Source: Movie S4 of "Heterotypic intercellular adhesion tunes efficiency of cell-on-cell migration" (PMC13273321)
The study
The authors ask what role adhesion between a migrating cell and the cells it moves through plays in migration. Their case is the primordial germ cells of the Drosophila melanogaster embryo, which are carried into the midgut at gastrulation and later have to cross its epithelium (transepithelial migration, TEM). They combine live imaging, genetic changes in the adhesion protein E-cadherin, and a computer model.

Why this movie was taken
It is part of the basic description of E-cadherin during TEM in otherwise unmanipulated living embryos. Both proteins are tagged at their endogenous genes: Vasa-GFP (green) marks the germ cells, and E-cadherin-mScarlet (magenta) shows E-cadherin in all cells that have it. One panel, dorsal cross-sectional view of the gut, a single plane by two-photon microscopy, one frame every 5 min. There are 17 frames; the printed clock runs from 00:00 to 01:20 (hours:minutes, from the frame interval). No scale bar is given.

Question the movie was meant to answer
Where is E-cadherin in the germ cells and in the gut epithelium during this period, and does its distribution change over time?

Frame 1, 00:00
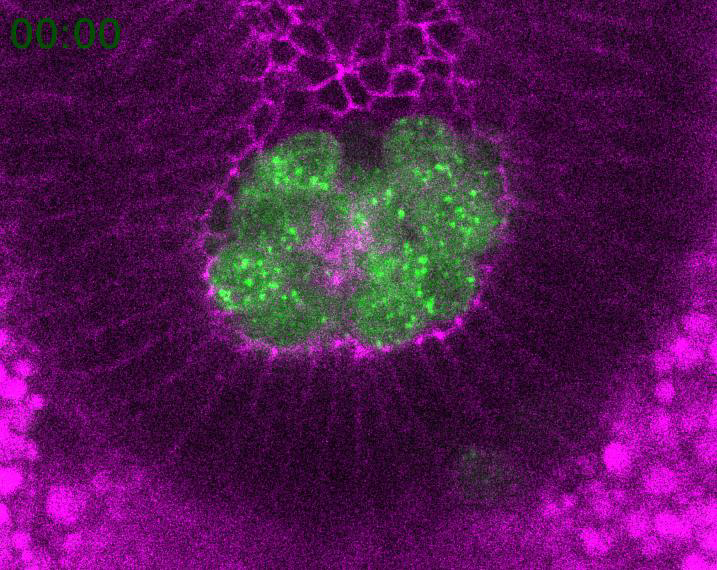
The primordial germ cells sit as a compact cluster inside the posterior midgut pocket, still enclosed by its epithelium. Vasa-GFP fills their cytoplasm and concentrates in bright puncta, probably germ granules. Around them, the midgut cells form a polarised wall: E-cadherin is concentrated in a beaded line where their apical ends face the cluster, as expected for adherens junctions, and only weakly marks the lateral membranes that radiate outward toward the basal side. The polygonal E-cadherin network next to the pocket probably belongs to adjoining epithelium cut across its cell outlines. The large bright globules farther out are most likely autofluorescent yolk, not E-cadherin.

The germ cells carry E-cadherin too. Its clearest signal is a diffuse patch at the cluster's very centre, where their inner ends meet, while their outer faces are hard to separate from the epithelial junctions. This fits the rosette known from other live imaging, in which germ cells enrich E-cadherin at their inward-facing rear and keep it on the surface as they detach, so that contraction at the rear, not E-cadherin loss, seems to release them (PMC7479147). They then cross as the midgut wall turns mesenchymal. The movie can test whether E-cadherin changes in either tissue during that period.

For now the barrier looks largely continuous and the cluster intact. One faint Vasa-positive body lies beyond the apical line, perhaps a germ cell mostly out of plane; this frame cannot show how it got there.

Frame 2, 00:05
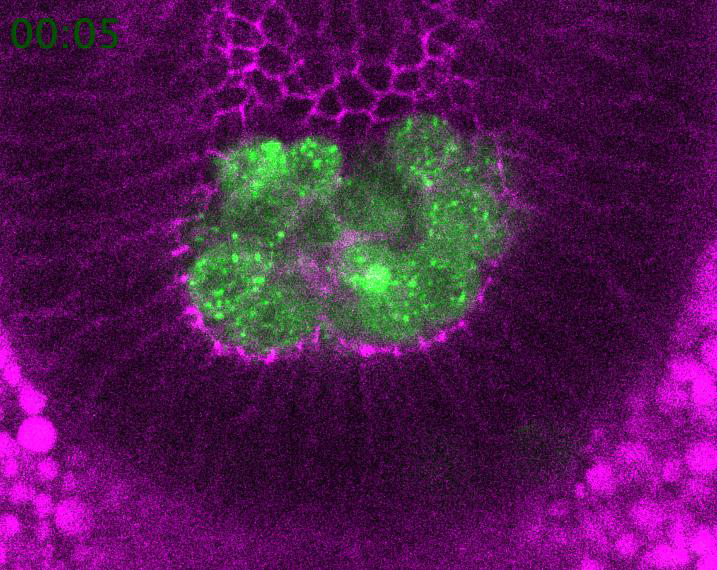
The germ cells shift against one another inside the pocket but stay together, and none visibly crosses the epithelium. Their outlines are rearranged and one now holds a large, intense Vasa accumulation, perhaps clustered germ granules or a brighter part of the cell entering the plane. The diffuse E-cadherin at the cluster's centre now looks more like seams running between rounded germ cells, which supports its being at germ cell-germ cell contacts. It looks somewhat weaker, but one interval in a single plane cannot separate loss of adhesion from a changed section.

In the midgut wall, E-cadherin still forms apical beads beneath the cluster, now more distinct, while along one flank the line is broken into short, separated bars. That could be early junction remodelling, or the wall being cut obliquely as the pocket moves; the neighbouring polygonal network has changed too, favouring some movement. The isolated Vasa-positive body has nearly faded from the plane, so it is no evidence of a crossing.

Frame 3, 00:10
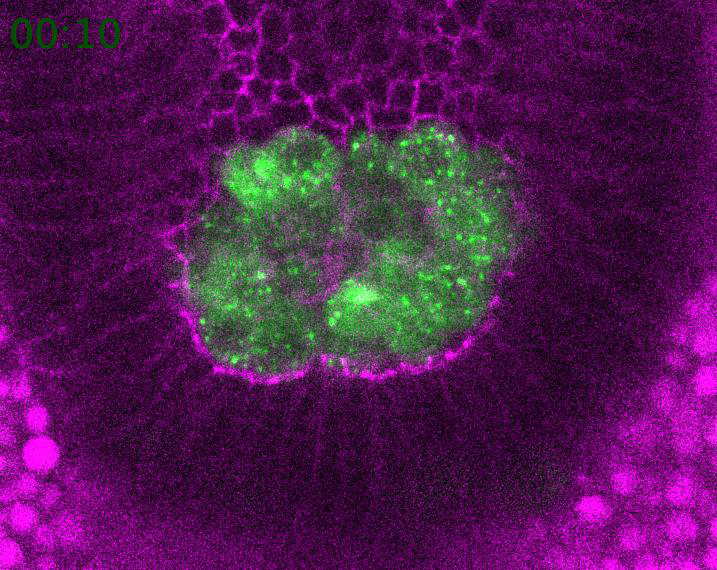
The germ cells fill the cleft between them as the cluster broadens, while the midgut wall stays closed around them. The open cleft nearest the polygonal epithelium is now occupied by Vasa-positive cytoplasm, so the outline is rounder, but the cluster's section is about a tenth larger than at 00:05, so this is not compaction. A cell may have shifted into the cleft, or the plane may now cut a wider part of the pocket; none has crossed the wall.

In the midgut epithelium, E-cadherin beads beneath the cluster and along its lower flank now join into a nearly continuous apical line. This weakens the idea that the earlier broken bars marked junction disassembly, and a changed section through the wall explains them better. The line is interrupted where it dips toward the cleft between two germ cells, but no cell enters there, so this is probably the apical surface folding to fit them.

Among the germ cells, the E-cadherin patch at the centre has faded: its excess over the rest of the cluster is less than half that at 00:00, while the apical line is about as bright as before. What remains is diffuse and extends along a seam between neighbours. The inner contacts may be losing or redistributing E-cadherin, or the plane may have left the middle of the rosette.

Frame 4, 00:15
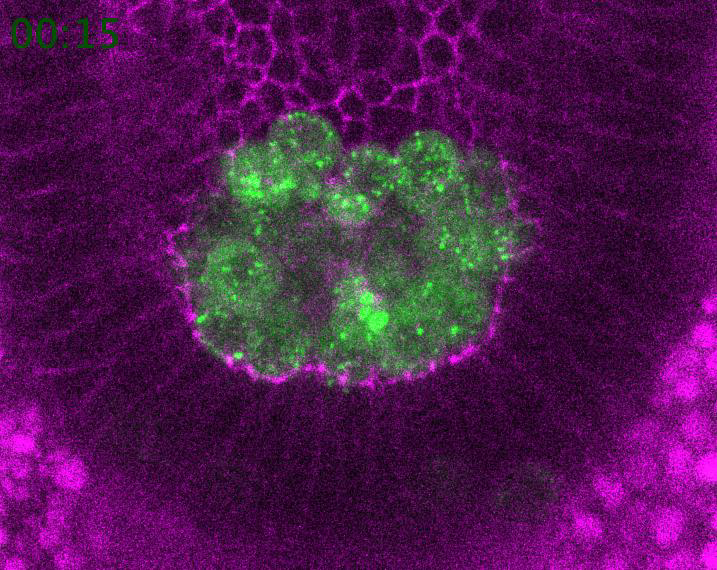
The germ cells nearest the polygonal epithelium now stand out as separate rounded bodies with clefts between them, while the cluster as a whole stays inside the pocket. Rounding would fit weakening contacts between germ cells, and the cluster's section keeps growing slightly, but diffuse E-cadherin still lies among the central cells about as strongly as at 00:10, so this interval adds no clear loss of it.

The midgut cells keep E-cadherin at their apical ends. Its line beneath the cluster again resolves into beads, probably separate junctions between neighbouring cells, and the back-and-forth between beads and line argues against steady disassembly. On the flank opposite the broken bars, Vasa-positive cytoplasm reaches the apical boundary, where E-cadherin fans outward. A germ cell may be pressing into the wall there, but an apical fold would look similar.

Two faint Vasa-positive bodies lie close together on the basal side, still without a visible route across.

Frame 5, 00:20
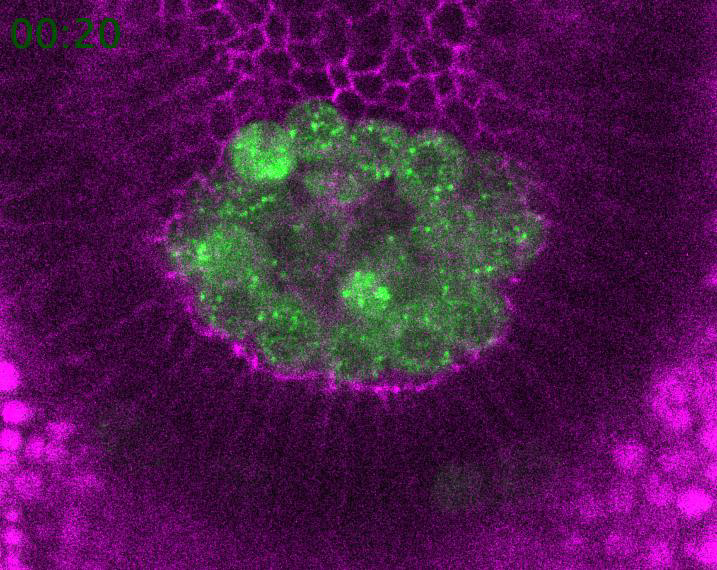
The germ cells spread toward the flanks of the pocket and now ring a centre with little Vasa, but none visibly crosses the wall. The cluster's section is almost 40% larger than at 00:00. Vasa-positive cytoplasm fills the pocket's two lateral corners, where only weak, patchy E-cadherin borders it. Germ cells may be pushing into the folds there, or the pocket may be widening in this section; the neighbouring polygonal network has shifted again, so part of the change is probably movement. The similar change on both flanks makes the local push I considered at 00:15 less likely.

Among the germ cells, only a faint E-cadherin seam remains near the centre and around a small central cell, covering much less of the cluster than the patch at 00:00. Some contact probably persists there as the cells round up. Beneath the cluster, the midgut cells' apical E-cadherin is again nearly continuous, so that barrier holds.

At least three faint Vasa-positive bodies lie on the basal side, two side by side as at 00:15 and one toward the opposite flank. They are probably germ cells mostly out of plane, so some seem to be outside the pocket already.

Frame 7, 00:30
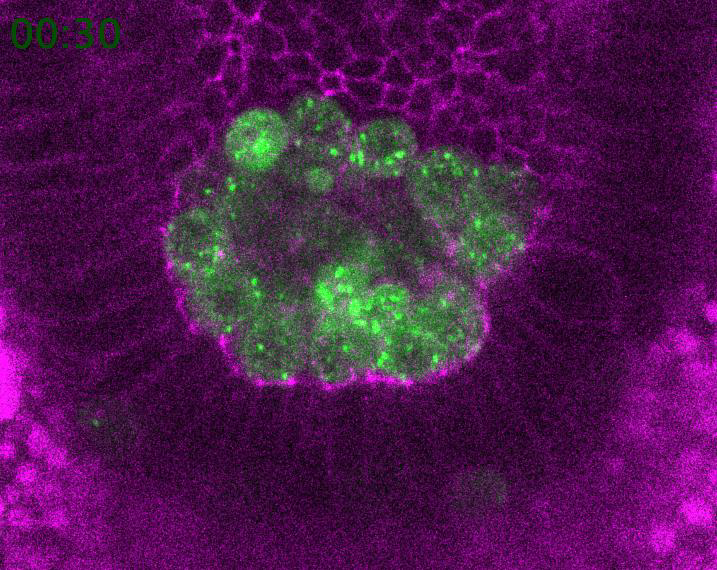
The germ cells are spreading out along the midgut wall, each rounder and more distinct, around a widening centre that holds little Vasa. The E-cadherin seam there has broken into faint patches, the clearest between cells on one side. That fits loosening contacts between germ cells, though cells leaving the plane would also thin the signal.

The midgut wall reshapes without visibly opening. On one flank its apical surface dents progressively inward between two groups of germ cells, with lateral membranes fanning from the dent. Just behind the dent an epithelial cell swells: a wedge-shaped profile at 00:25 becomes a large oval by 00:30, weakly outlined by E-cadherin and free of Vasa. It may be rounding for mitosis and helping to push the wall inward, though a cut through the wide part of a cell would look similar. No Vasa-positive cytoplasm extends through the wall there. Beneath the cluster, apical E-cadherin was continuous at 00:25 and is beaded again now, so the beading still is not steady junction loss.

On the basal side, one faint Vasa-positive body remains near each of the sites seen at 00:20. One now shows a punctum, supporting germ cells mostly out of plane, by an unseen route.

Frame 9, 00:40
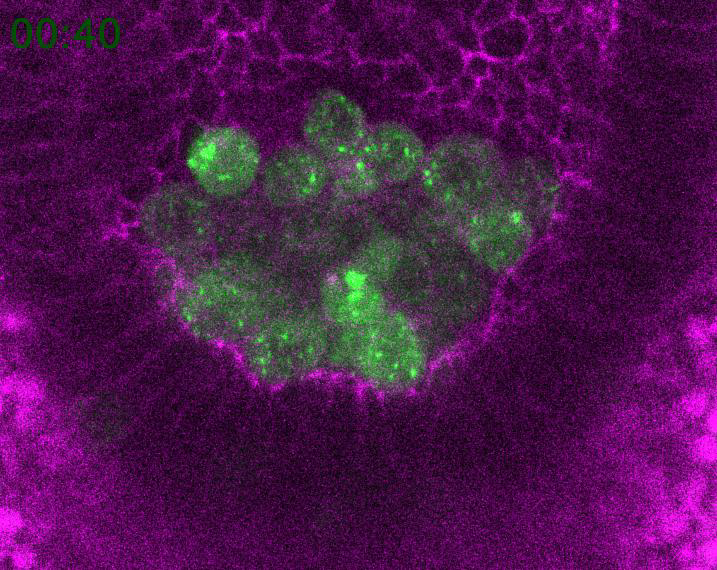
The germ cells are separating into individuals, most clearly next to the polygonal epithelium, where several are now nearly spherical with open gaps between them. The gaps show that contacts have released there, although the pocket also widens and some cells probably leave the plane. E-cadherin is not gone from them: small patches persist where a few cells still touch, and a spot sits on the edge of the cell with the brightest Vasa accumulation. In other live imaging, germ cells likewise keep surface E-cadherin as they detach, pulled apart by contraction at their rear (PMC7479147).

On the midgut wall's flank, the enlarged epithelial cell behind the dent is a nearly circular E-cadherin outline by 00:35, slightly wider than a germ cell and in contact with the fold, which is then deepest and rich in E-cadherin. By 00:40 the circle is gone and the fold has flattened into a sloping apical edge. Such brief rounding suggests mitosis, perhaps driving the fold, but nothing here marks chromosomes; the wall was not breached. The germ cells packed beside it have largely given way to a dim area inside the pocket. Beneath the cluster, apical E-cadherin looks thinner and more jagged, with short basal-pointing spurs along lateral membranes. This could be early junction remodelling or an oblique section.

No crossing is visible; one basal Vasa-positive body has faded from the plane and the other is barely detectable.

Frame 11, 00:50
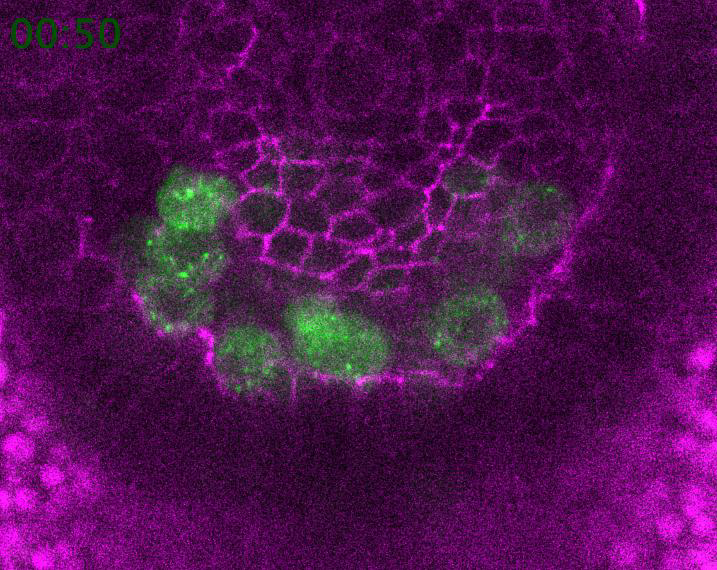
The germ cells now lie mostly along the midgut wall as single rounded cells or small groups, and the pocket's middle is taken over by epithelium seen face-on. A sharp polygonal E-cadherin network enters from the adjoining epithelium by 00:45 and broadens by 00:50, replacing the germ cells that were spherical there. The plane is probably grazing the apical junctions of a curved or folding part of the wall as the gut moves. Faint Vasa haze within some polygons suggests germ cells just above or below that sheet, so the drop in cell number here is not evidence of exit.

Strong, connected outlines show that these epithelial cells still hold junctional E-cadherin. Beneath the cluster, however, the apical line is thin and uneven, and it is least distinct where one germ cell bulges against it, either local weakening or an oblique cut.

In germ cells, E-cadherin is mostly faint and diffuse. The spot beside the brightest Vasa accumulation intensifies at 00:45, then only a dim patch remains on the oval cell probably corresponding to it. No crossing is visible.

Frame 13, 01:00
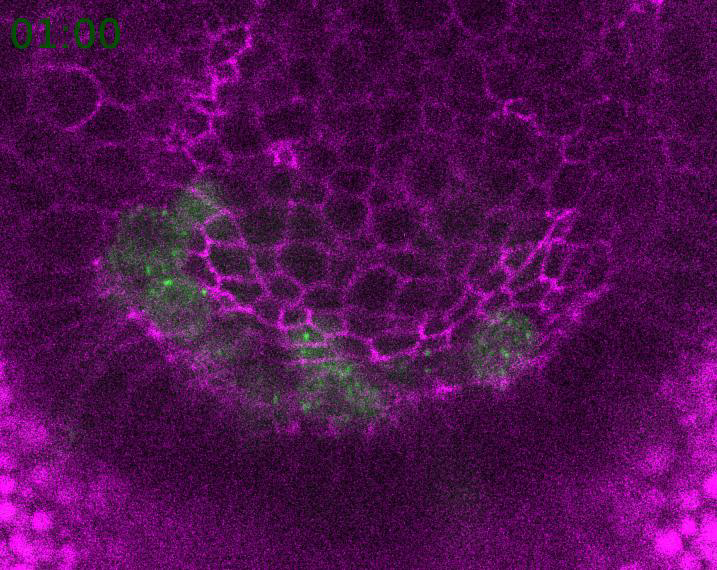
The midgut epithelium seen face-on now fills most of the pocket, and the germ cells are confined to a crescent between this sheet and the outer wall. Its E-cadherin is sharpest along the rim next to the germ cells and weaker around the larger outlines at its centre. This is what a domed roof would give if the plane cut apical junctions at the rim and lateral membranes in the middle, so the sheet's spread and the loss of germ cells probably reflect gut movement through the plane, not mass exit.

At 00:55 a dim Vasa streak spans the thickness of the outer wall, from the apical line to a faint basal body present before, at about twice the background. By 01:00 it has mostly gone and the basal body is a little brighter. This is a first candidate for a germ cell between midgut cells, but it is too far out of focus to follow, and the E-cadherin line above it stays bright.

Elsewhere along that wall, the apical E-cadherin line, patchy by 00:55, is now a diffuse band with few bright segments, and Vasa-positive cytoplasm reaches it and blurs into it. That fits loosening junctions with germ cells entering the wall, but Vasa dims in the same place, so grazing the pocket's edge explains it equally well.

Within the germ cells, E-cadherin remains faint, without clear contact seams. The parallel bars across one Vasa-positive area may be movement during the scan.

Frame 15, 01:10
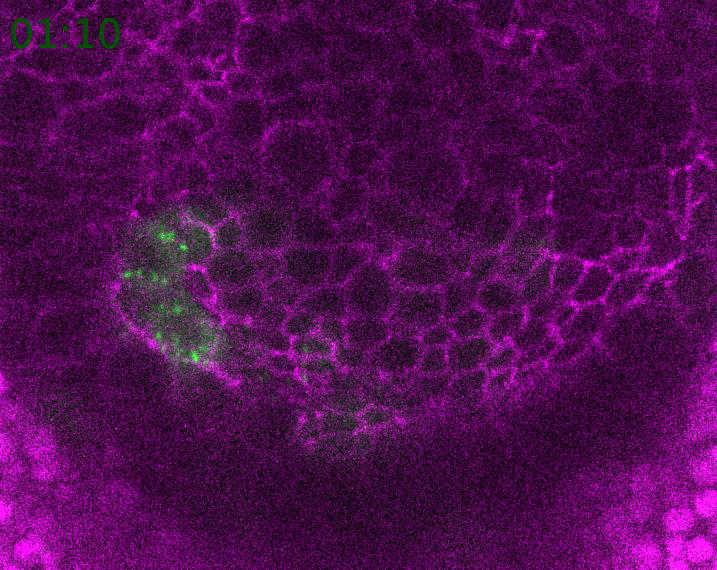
The midgut epithelium now closes over most of the pocket in this plane, leaving one compact germ cell group at a flank. On the opposite flank, a germ cell present at 01:00 is replaced by 01:05 with elongated epithelial outlines holding only traces of Vasa, and by 01:10 with a connected polygonal E-cadherin network. No matching Vasa-positive body appears on the basal side, so that cell more likely left the plane than crossed the wall. Within the face-on sheet, a few cells have large, weak, round E-cadherin outlines, perhaps rounding for mitosis.

Beneath the former cluster, a Vasa haze has shifted outward since 01:00 and now lies among small E-cadherin-outlined polygons, reaching slightly past the outermost ones. A germ cell may be lodging among the wall's cells there. Grazing the wall's apical junctions with a germ cell just above or below the plane would look similar.

Beside the remaining group, the wall's E-cadherin is again a fairly distinct line, which weakens the loosening I considered at 01:00, at least on this flank. Inside these germ cells, Vasa puncta stay bright while E-cadherin is faint, with no clear contact seams.

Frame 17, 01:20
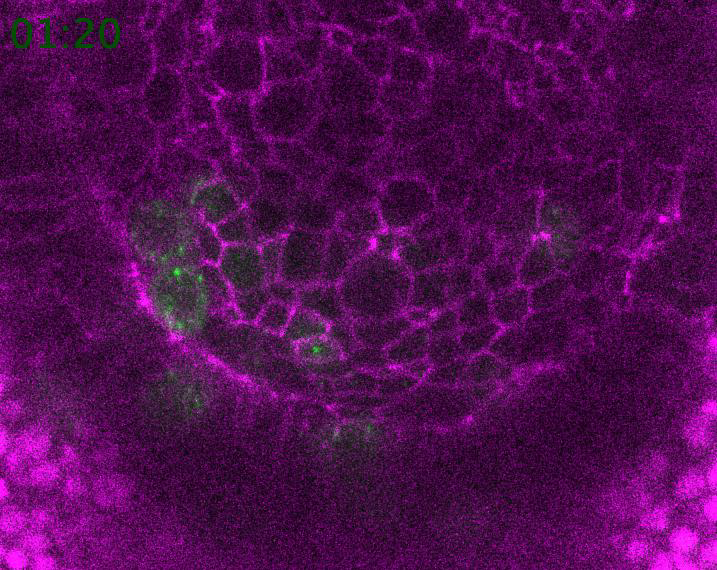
Germ cells now appear to be entering the midgut wall, the best evidence for transepithelial migration so far. Beside the flank group, a Vasa-positive body straddles the wall at 01:15 where the E-cadherin line is weakened, and by 01:20 a dimmer one lies about half a germ cell's width basal to it, with the line continuous above. Beneath the former cluster, the Vasa haze among the small polygons becomes a body with puncta, and by 01:20 it lies on the basal side of the line. This favours a germ cell lodged in the wall over a grazing section. Both are probably still between epithelial cells, though cells drifting into the plane could mimic this sequence.

By 01:20 the midgut cells show a long, nearly continuous E-cadherin line between these bodies and the pocket, so any opening is probably local or resealed rather than a general loss of junctions. In the face-on sheet, one epithelial cell has a large round outline at 01:15 and 01:20, about as wide as a germ cell, perhaps in mitosis.

Among the germ cells still inside, E-cadherin stays faint. A small Vasa-positive cell has a distinct E-cadherin outline, which could belong to it or its epithelial neighbours. Vasa reappears on the opposite flank, consistent with that cell having left the plane.

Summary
The primordial germ cells begin as an adherent cluster in the midgut pocket, enclosed by an epithelium whose apical junctions form a barrier. At 00:00, E-cadherin marks the wall's apical ends strongly and the cluster's centre diffusely, as expected for a rosette with E-cadherin at the inward-facing rears. Between 00:00 and 00:40 the cluster's section widens by about 40% and the germ cells round up and separate, with only patches of E-cadherin left at their contacts. Contacts clearly release, but other live imaging found that E-cadherin stays on the surface during separation (PMC7479147), so its loss need not be the cause.

The wall folds around them, once beside an epithelial cell that rounds up (00:25 to 00:35), but its apical line alternates between beads and a continuous band, so junctions show no steady disassembly. From 00:45, epithelium seen face-on replaces much of the cluster, and the falling germ cell number mostly reflects gut movement through the plane. At 00:55 a dim Vasa streak spans the wall. At 01:15 a Vasa-positive body straddles a weak point in the line, and by 01:20 two bodies lie just basal to it. One had shifted outward at the same site since about 01:00. These are probably germ cells entering the wall, but no single cell is followed all the way across.

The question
The movie answers partly. In the midgut epithelium, E-cadherin is concentrated apically and weak along lateral membranes (00:00 to 00:30), and it outlines cells seen face-on (00:45 to 01:20). The apical line becomes thin and diffuse, roughly a third dimmer above background by 00:50 to 00:55, but a long line is bright again at 01:20, so I see no lasting general loss; local loosening remains possible.

In germ cells, E-cadherin is much weaker and diffuse. The central patch is clearest at 00:00 and falls by more than half by 00:10, while the wall's line hardly changes; it is patchy by 00:30 and without clear seams from 01:00. So the signal at inner contacts declines in this plane, by loss, redistribution or a changed section. The shifting single plane prevents separating these, and germ cell signal at the wall cannot be told from epithelial signal.

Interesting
Some epithelial cells develop large, round, weak E-cadherin outlines, about as wide as a germ cell and free of Vasa: behind the dent in the wall at 00:35 (gone by 00:40), and in the face-on sheet from 01:05 to 01:20. They could be rounding for mitosis, and other *Drosophila* epithelia lower E-cadherin as they do so (PMC7132200); elsewhere in the embryo, such rounding opens a path for invading macrophages (PMC9271085). No germ cell enters beside the 00:35 cell. Confidence is moderate, since a cut at another depth also enlarges outlines. A histone marker, then blocking division with *string* mutants, would test it.

Faint Vasa-positive bodies lie basal to the wall from 00:00, at least three by 00:20, before any visible opening. They could be germ cells that crossed early or never entered the pocket. I am fairly sure they are germ cells, as one holds a punctum at 00:30, and the study's F-actin movie also shows germ cells there while the cluster is still packed; their route is unknown. Photoconverting germ cells at the blastoderm stage and tracking them in volumes would show it.

A small, smooth Vasa-positive sphere without puncta sits between germ cells at 00:30. It could be a bleb, a shed fragment or merely a cell's cap. Confidence is low; rapid z-stacks with membrane and nuclear markers would decide.

